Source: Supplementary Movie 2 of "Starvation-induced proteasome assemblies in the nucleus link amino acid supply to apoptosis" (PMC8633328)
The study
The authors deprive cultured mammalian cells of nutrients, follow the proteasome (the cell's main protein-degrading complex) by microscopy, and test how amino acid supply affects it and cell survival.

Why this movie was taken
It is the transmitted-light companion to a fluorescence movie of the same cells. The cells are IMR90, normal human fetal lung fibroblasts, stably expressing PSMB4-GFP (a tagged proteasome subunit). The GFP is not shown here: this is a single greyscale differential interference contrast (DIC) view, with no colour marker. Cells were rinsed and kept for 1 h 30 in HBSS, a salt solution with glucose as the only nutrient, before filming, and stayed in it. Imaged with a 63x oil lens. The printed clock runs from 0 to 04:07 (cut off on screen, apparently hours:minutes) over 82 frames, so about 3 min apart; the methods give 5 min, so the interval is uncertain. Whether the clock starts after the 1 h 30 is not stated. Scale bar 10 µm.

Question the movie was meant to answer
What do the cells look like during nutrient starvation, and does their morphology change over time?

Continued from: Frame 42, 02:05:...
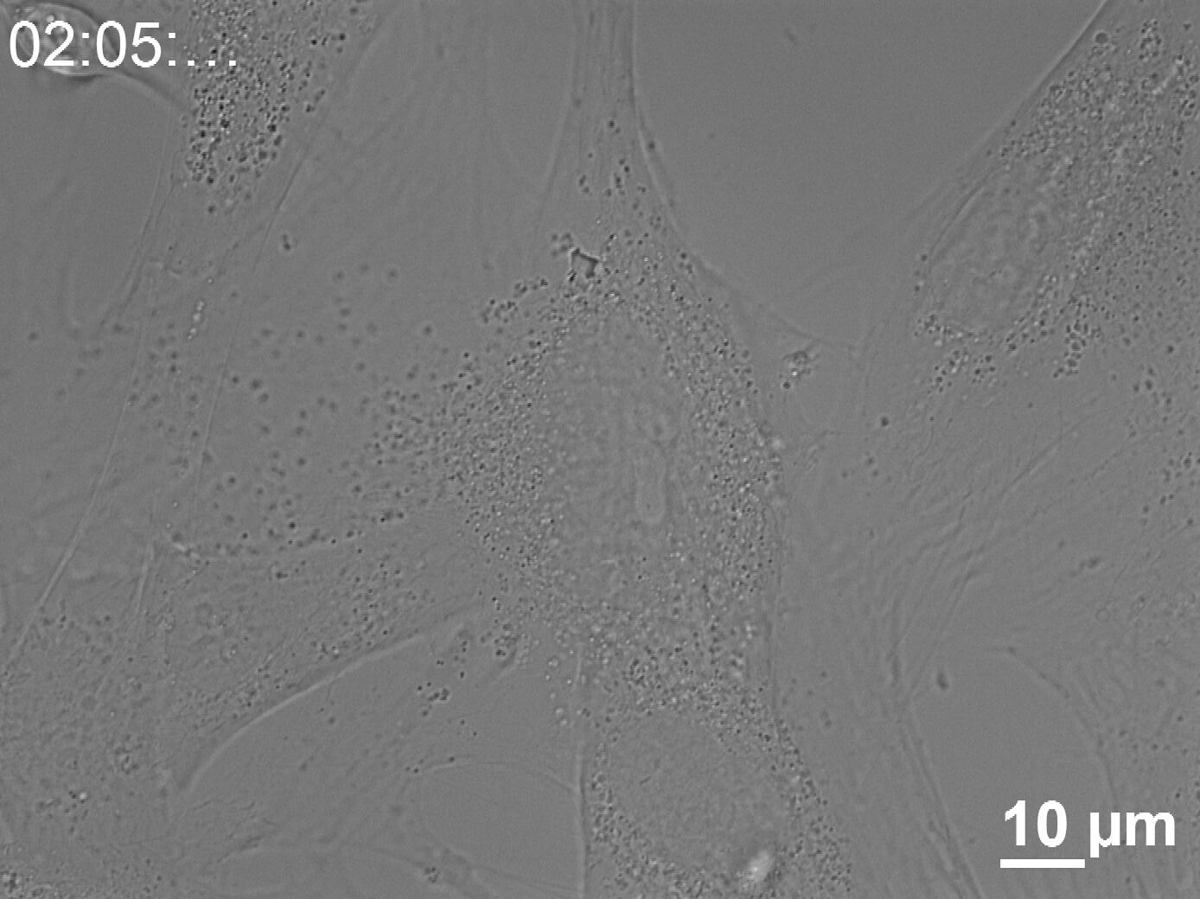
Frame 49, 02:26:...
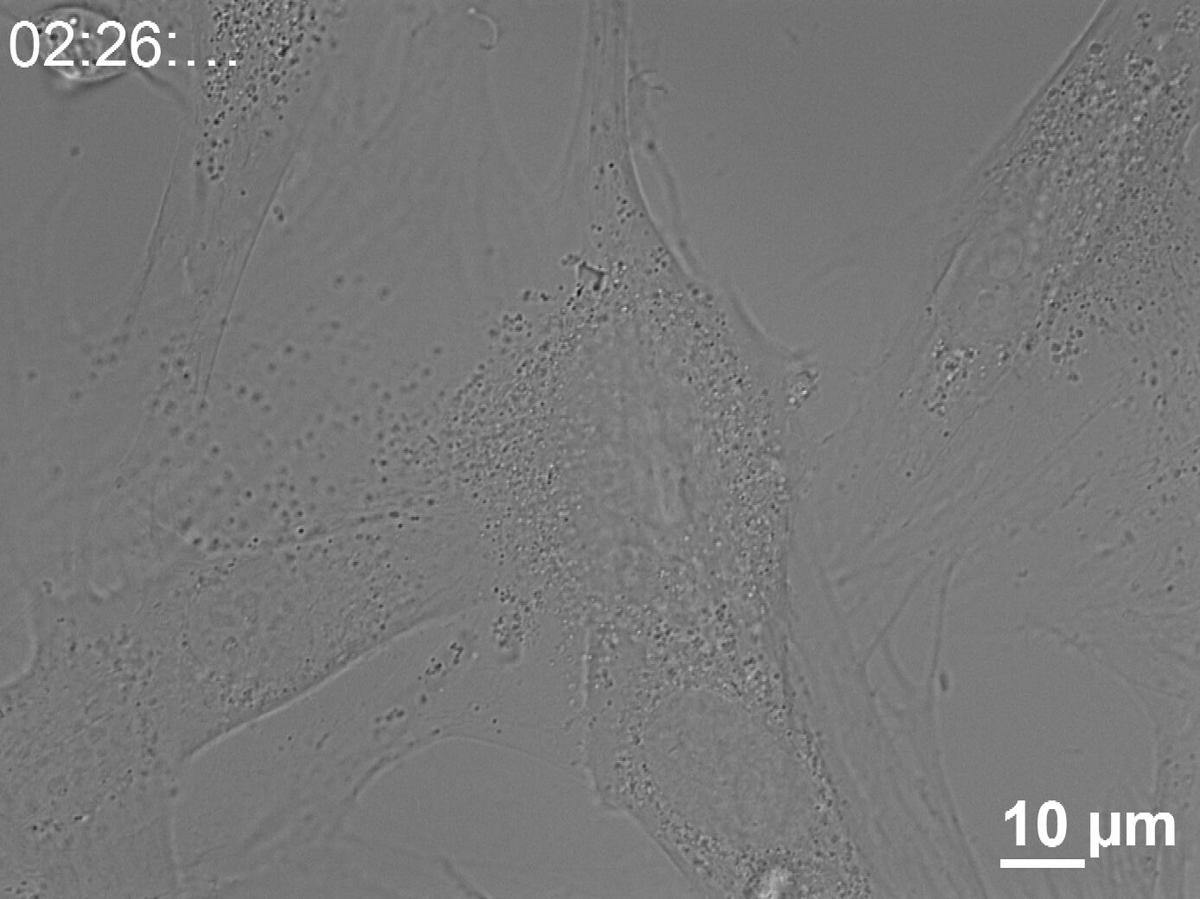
The fibroblasts are retracting margins and re-tensioning them, not failing. The cell above the daughters is narrowing toward them: its granular body begins to draw back, and the long straight ridge running past the daughter fades between about 02:14 and 02:20. That edge probably let go of its adhesions under myosin tension, but thin strands still reach toward the daughters, so its tail has narrowed rather than clearly withdrawn. The daughter pair's upper border now ruffles and has a new concave edge.

The lower cell draws in its lower-left side from about 02:11, and by 02:20 a slanting edge runs from a pointed corner. The central cell's thin sheet crossing the gap is anchored there. Its loose margin has become a smooth arch, with granules lined up behind it, so the sheet has matured from protrusion to a tensed web.

Granule-poor ovals now show in both daughters and are probably re-formed nuclei, more distinct than at 02:05, though focus helps. The central cell's fold along its upper process is new and probably a ruffle. Nuclei of the older spread cells persist, without blebbing.

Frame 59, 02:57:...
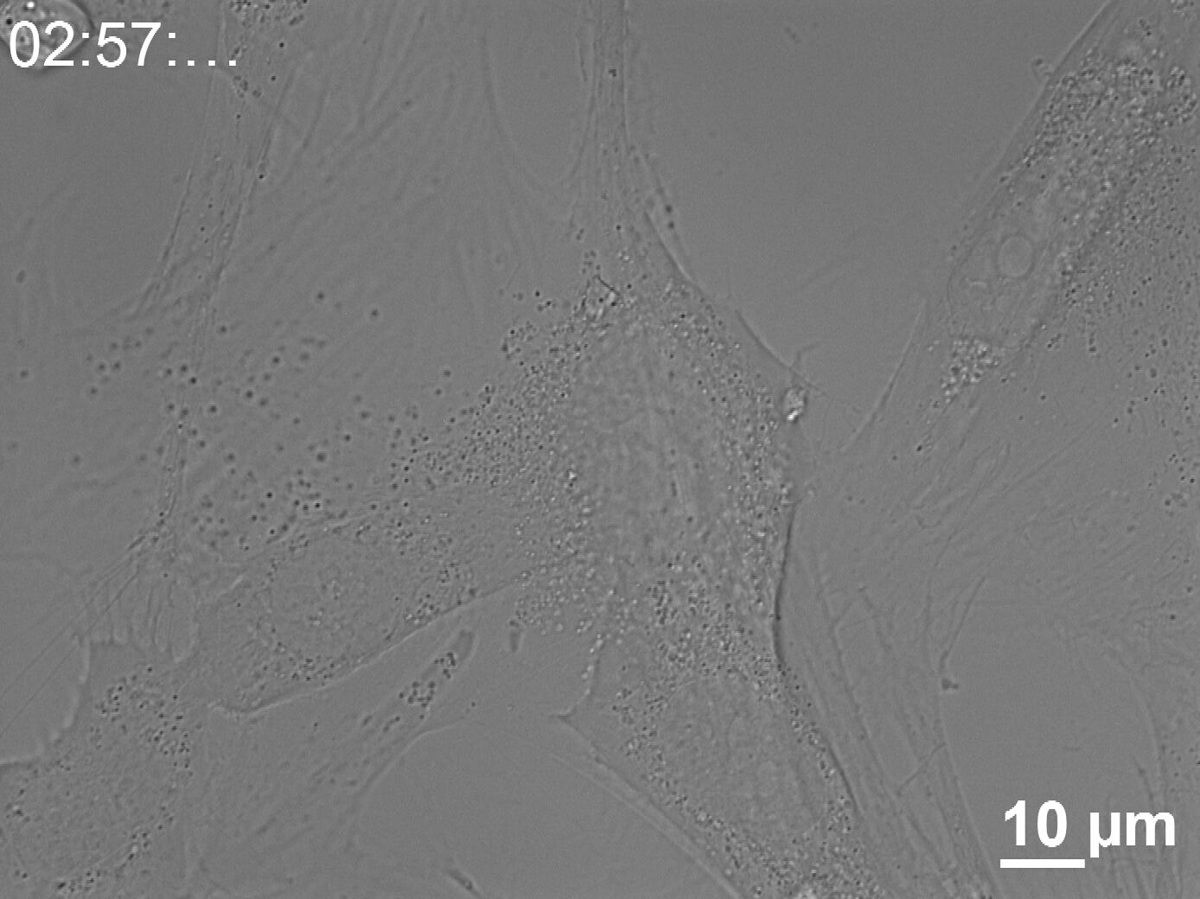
The two daughters are drawing apart, becoming distinct fibroblasts. From 02:32 a notch opens in their shared upper border and by 02:41 is a deep V with tensed edges; the daughter toward the central cell also lifts its lower corner by about 5 µm. Each is probably pulling on its own adhesions. Contact persists below the notch, so abscission stays undecided, but that daughter's granule-poor oval is now clearly ringed by organelles, strengthening the case for a re-formed nucleus.

The cell above gathers its edge into a narrow, vesicle-bearing process, distinct by 02:41, which sweeps toward the notch and ends in a fan of fibres. Its granular body withdraws away from the daughters over the same minutes, so the process is probably a tail narrowing behind it. Straight strands trailing from its tip look like retraction fibres, suggesting it drags across old adhesions.

The lower cell extends a pointed corner, and the central cell's opposite edge becomes a sharp, tensed arch. No starvation collapse is visible.

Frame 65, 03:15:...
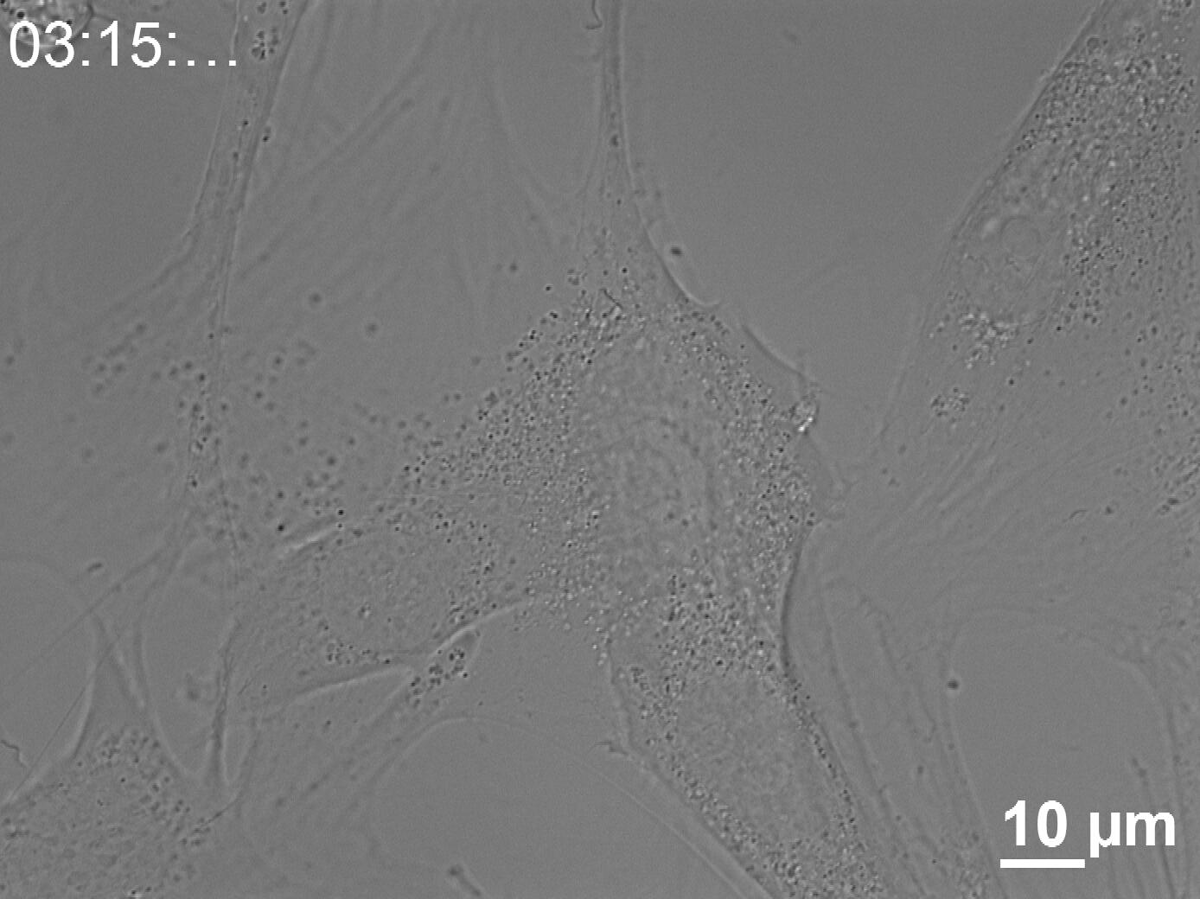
The daughters are completing a separation that looks nearly total, each pulling into its own tapered shape. The notch between them deepens by several microns. The outer daughter narrows to a sharp peak held by strands, while the daughter toward the central cell draws its flank inward by about 4 µm, leaving a thin tail down to the last contact. In the companion fluorescence a fine PSMB4-GFP-positive line lies along this tail, the free edge of the central cell's thin sheet beneath the unlabelled daughter. Much of the tail is therefore probably that sheet's tensed edge, and it should not be read as an intercellular bridge. Abscission stays open.

The same daughter's lower border advances until, by 03:15, it meets the central cell's vesicle-bearing process beneath, so it is still protruding. A bright ruffle rises on its upper border, where the central cell's margin overlaps, so either cell may own it. The process from the cell above has thinned and its fan has faded, favouring a retracting tail.

The lower cell withdraws the corner it had just extended by about 6 µm, going through a ragged edge at 03:06; its adhesions there were evidently short-lived. The central cell pushes a thin lobe above its tensed arch. Nuclei persist, without blebbing or collapse.

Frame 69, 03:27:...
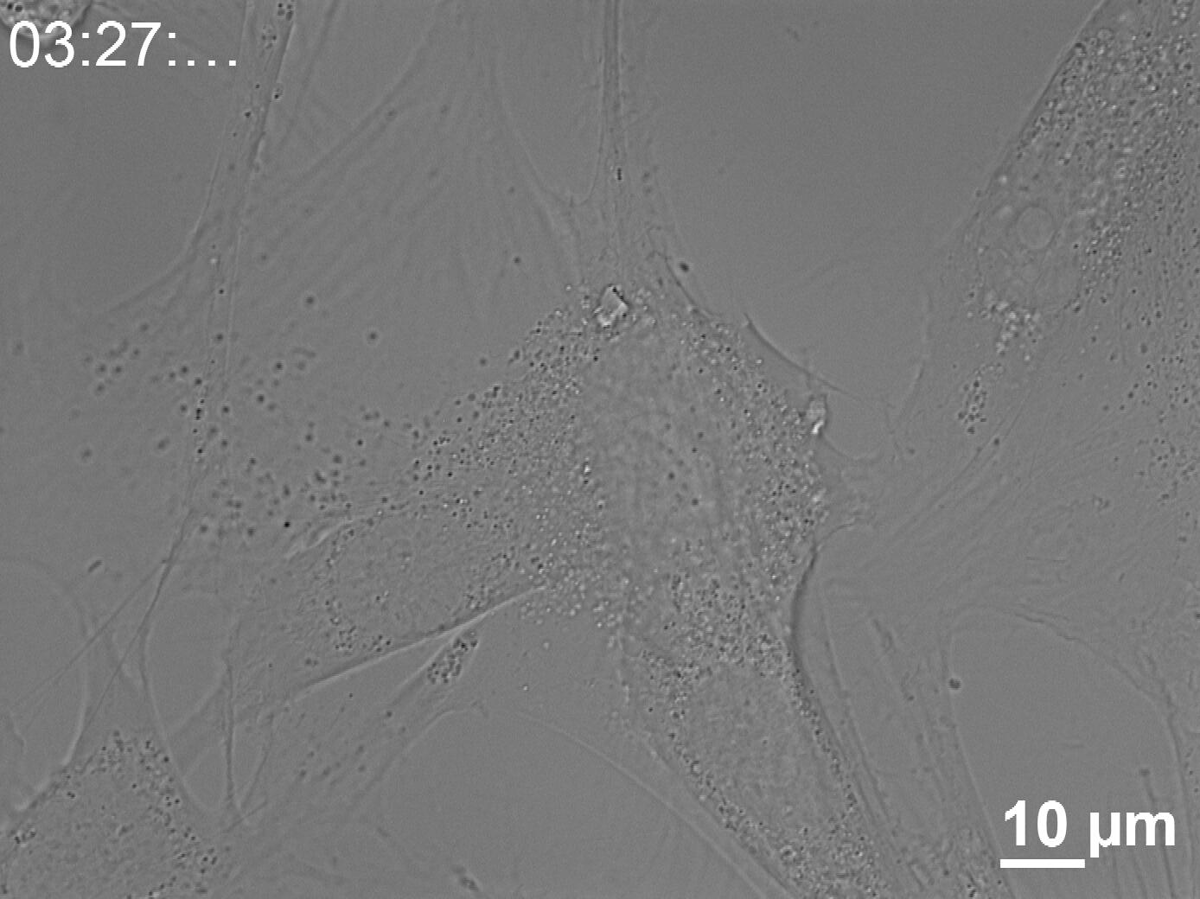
The daughter beside the central cell has switched its lower border from protrusion to tension. The edge that met the central cell's vesicle-bearing process at 03:15 straightens progressively, and by 03:27 it is one smooth line running to the central cell, with a narrow gap separating it from the process. The contact was probably weak, and actomyosin then pulled the edge taut between firmer adhesions. The ruffle on its upper border fades, and the tail toward its sister thins into strands with a small window between them. The straightest strand still coincides with the PSMB4-GFP-positive edge of the central cell's sheet, while a faint unlabelled extension from the daughter runs obliquely to the sister. Abscission remains open.

The central cell is the active one: its thin lobe advances a few microns toward the right-hand neighbour, whose organelles shift about 2–3 µm away. The angular, refractile inclusion at the base of its upper process is the one present in that process since the start. It has travelled most of the way to the nucleus, keeping its square outline, and looks brighter from 03:18 mainly through focus. Cytoplasmic or cortical flow as the process narrows could have carried it.

The lower cell's residual pointed corner smooths away. No cell blebs or collapses.

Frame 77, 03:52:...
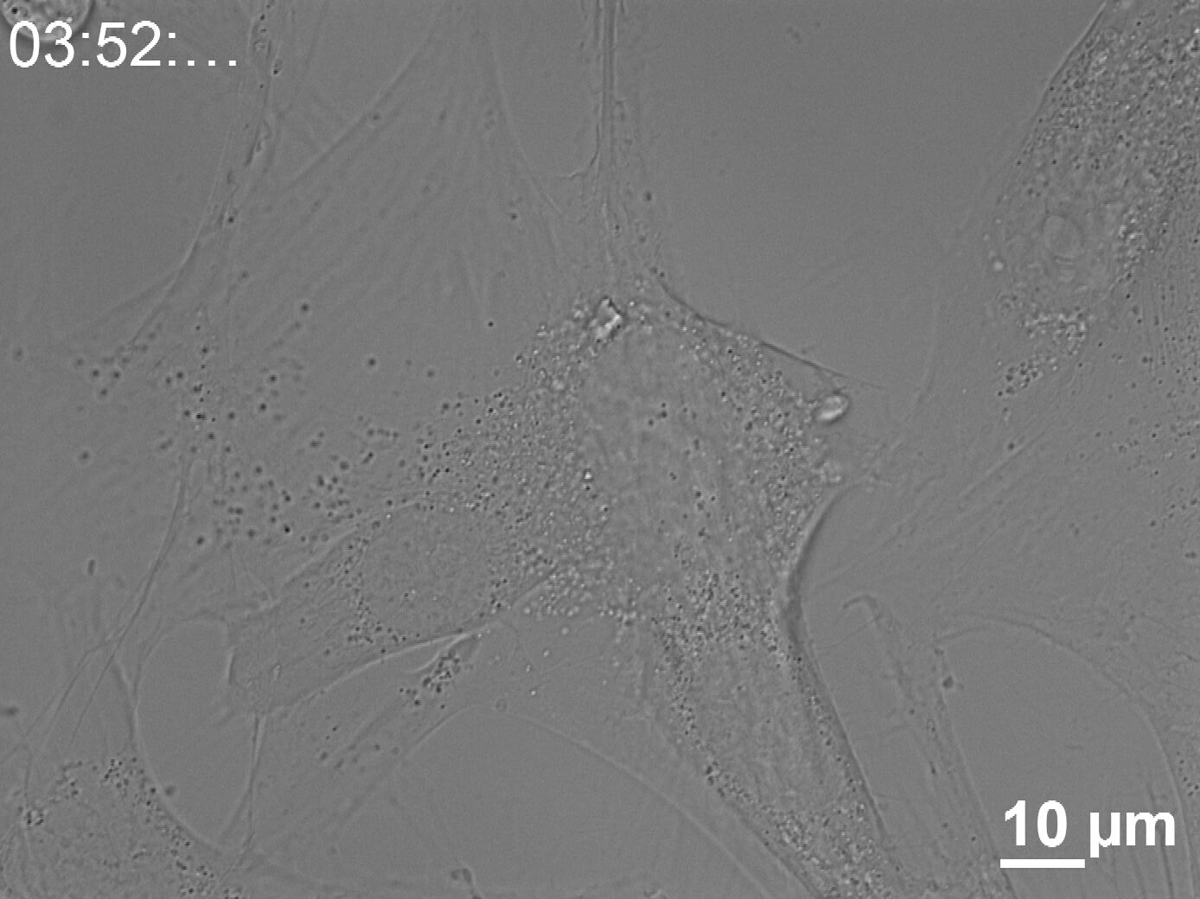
The daughter beside the central cell has let go of its far adhesions. Its pointed, oblique extension still reaches the sister at 03:46; by 03:49 the end has snapped back to a blunt, squared-off margin, and the window between the sisters has become a wide gap. That step within about three minutes suggests myosin tension overcame the remaining adhesions. A thin strand still crosses the opened gap, but it coincides with the PSMB4-GFP-positive edge of the central cell's underlying sheet, so it is not a bridge between the sisters. Abscission remains unproven. A clear oval among the daughter's granules further supports a re-formed nucleus.

The right-hand neighbour is drawing its contents away from the central cell: its nucleus shifts about 4 µm and a vesicle cluster about 6–7 µm, while its thin sheet stays spread. The central cell instead pulls its spiky upper margin into one straight edge, and a refractile knob beneath it enlarges and smooths, probably a membrane fold.

The angular inclusion keeps its form beside the central nucleus. No cell blebs or collapses.

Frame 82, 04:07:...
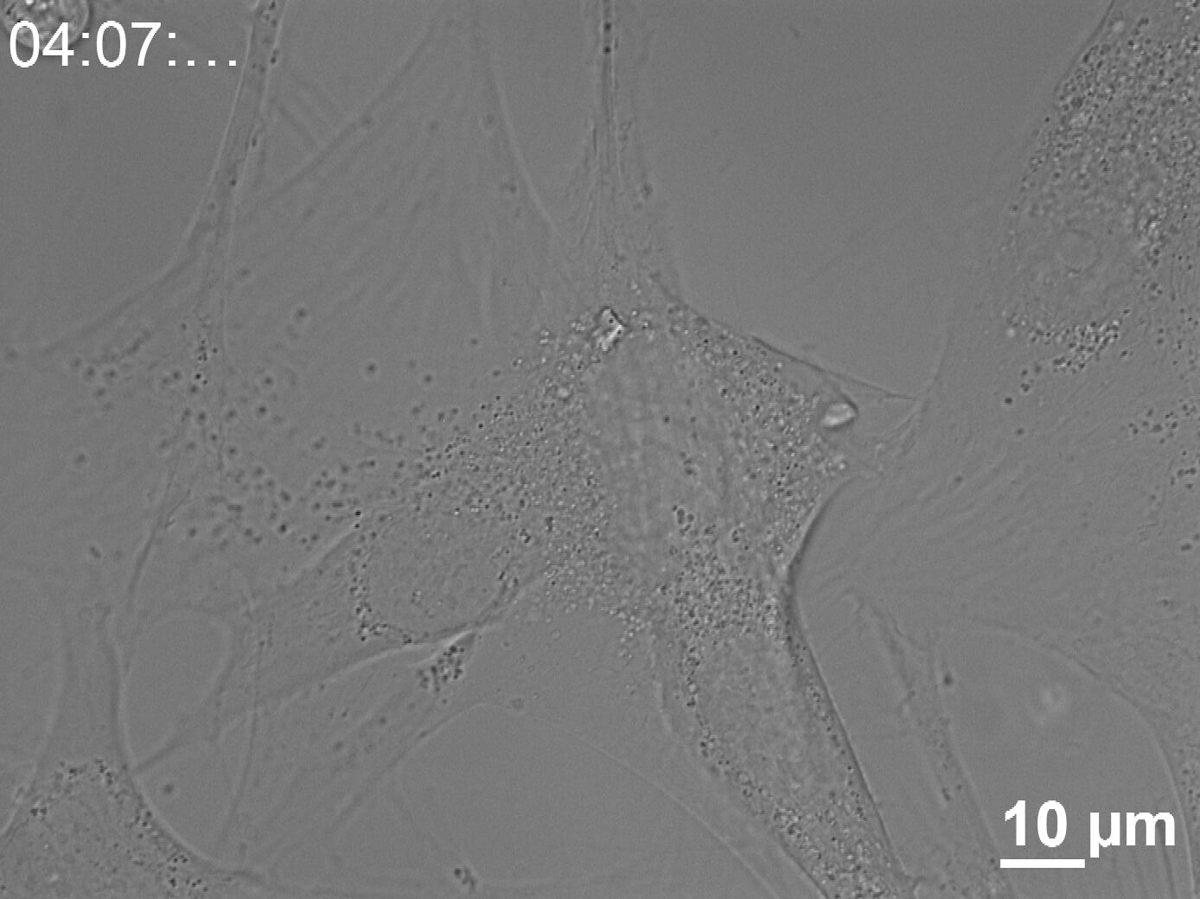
The daughter beside the central cell is spreading back into the space it had given up, so its release by 03:52 was a reset of adhesion rather than a final parting. Its blunt end softens and grows into a thin, pointed web; by 04:07 this tapers to the sister's margin, leaving a rounded gap above. This advance takes minutes, unlike the snap-back, and fits actin protrusion with new adhesions. Granules now more sharply outline its clear oval, further supporting a re-formed nucleus. The sister has traded its strand-held peak for a broader, blunt column. Abscission remains unproven.

The central cell's taut upper edge extends a few microns until it meets the right-hand neighbour's margin, while that neighbour's nucleus shifts about 2 µm and its vesicle cluster about 3–4 µm farther away.

After about four hours on camera, the spread cells have remodelled continually, and one completed cytokinesis, without visible blebbing or collapse. DIC cannot show how proteasomes contributed.

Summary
Lung fibroblasts hold their shape by balancing actin protrusion and adhesion against actomyosin tension, which needs ATP, probably supplied here by the glucose in HBSS. Already starved at clock 0, one cell was rounded in mitosis beside a spindle-shaped interphase neighbour. It elongated in probable anaphase at 06:05 and had cleaved by 09:07. The daughters flattened by about 43 min, and one extended a lamella by 52–58 min that organelles then entered. Probable nuclei appeared from about 01:40 and were clear by 02:26 (hours:minutes from here on). The daughters drew apart from 02:32, and one released its far adhesions between 03:46 and 03:49, then spread back to the sister's margin by 04:07. Abscission was never resolved; the strand left between them is probably the edge of the central cell's thin sheet.

The older cells kept exchanging territory. The spindle-shaped cell left the field and a tail on its former path recoiled by 01:16. The cell above narrowed to a tail, the central cell's upper process narrowed to a stalk, and the right-hand neighbour advanced during the first hour, then drew its nucleus and organelles away in the last.

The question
Starved fibroblasts mostly remain attached, spread and motile, with organelles gathered around the nucleus, and their morphology changes continually without visible general deterioration. Compare 00:00, 02:26 and 04:07: broad thin areas become narrower processes and tensed concave edges, but no followed spread cell blebs or collapses. The biggest change is the division and respreading (06:05 to 43 min). The movie answers partly. It shows the changes clearly, but with few cells, no fed control and shifting focus it cannot attribute them to starvation. DIC shows neither proteasomes, autophagy nor viability. The companion fluorescence shows that the central nucleus, nearly diffuse at clock 0, holds about 30 clear PSMB4 foci by 33 min and about 60 by 58 min, so proteasomes reorganise while the cell stays spread.

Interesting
1. A cell finished division and its daughters respread while starved. It may have committed to mitosis before nutrient loss. The division is near certain, the explanation a guess. These cells carry almost no PSMB4-GFP, so their proteasomes cannot be followed. Test: film H2B and a cyclin B reporter with and without amino acids, scoring mitotic entry, duration and abscission.

2. A thick cell at the upper-left corner is in view from about 01:40 to 04:07. It is teardrop-shaped when fully seen near 02:05–02:26, full of vesicles, tethered by a thin process and bright with PSMB4-GFP, its body as bright as other cells' nuclei, partly because it is thick. It stayed compact for over two hours, which fits a poorly spread or stressed cell better than mitosis. Its fate is unknown because it is mostly out of view. Test: a wider field with a chromosome label, a caspase reporter and a dead-cell dye.

3. The central cell's angular inclusion, present since clock 0, moves from over 20 µm above the nucleus to within a few microns by 04:07, over half of this by 43 min. Surface actin flow, dynein transport or withdrawal of the process could carry it. Movement is fairly sure, identity and mechanism unknown. Test: z-stacks with membrane label, surface beads, and myosin or dynein inhibition.

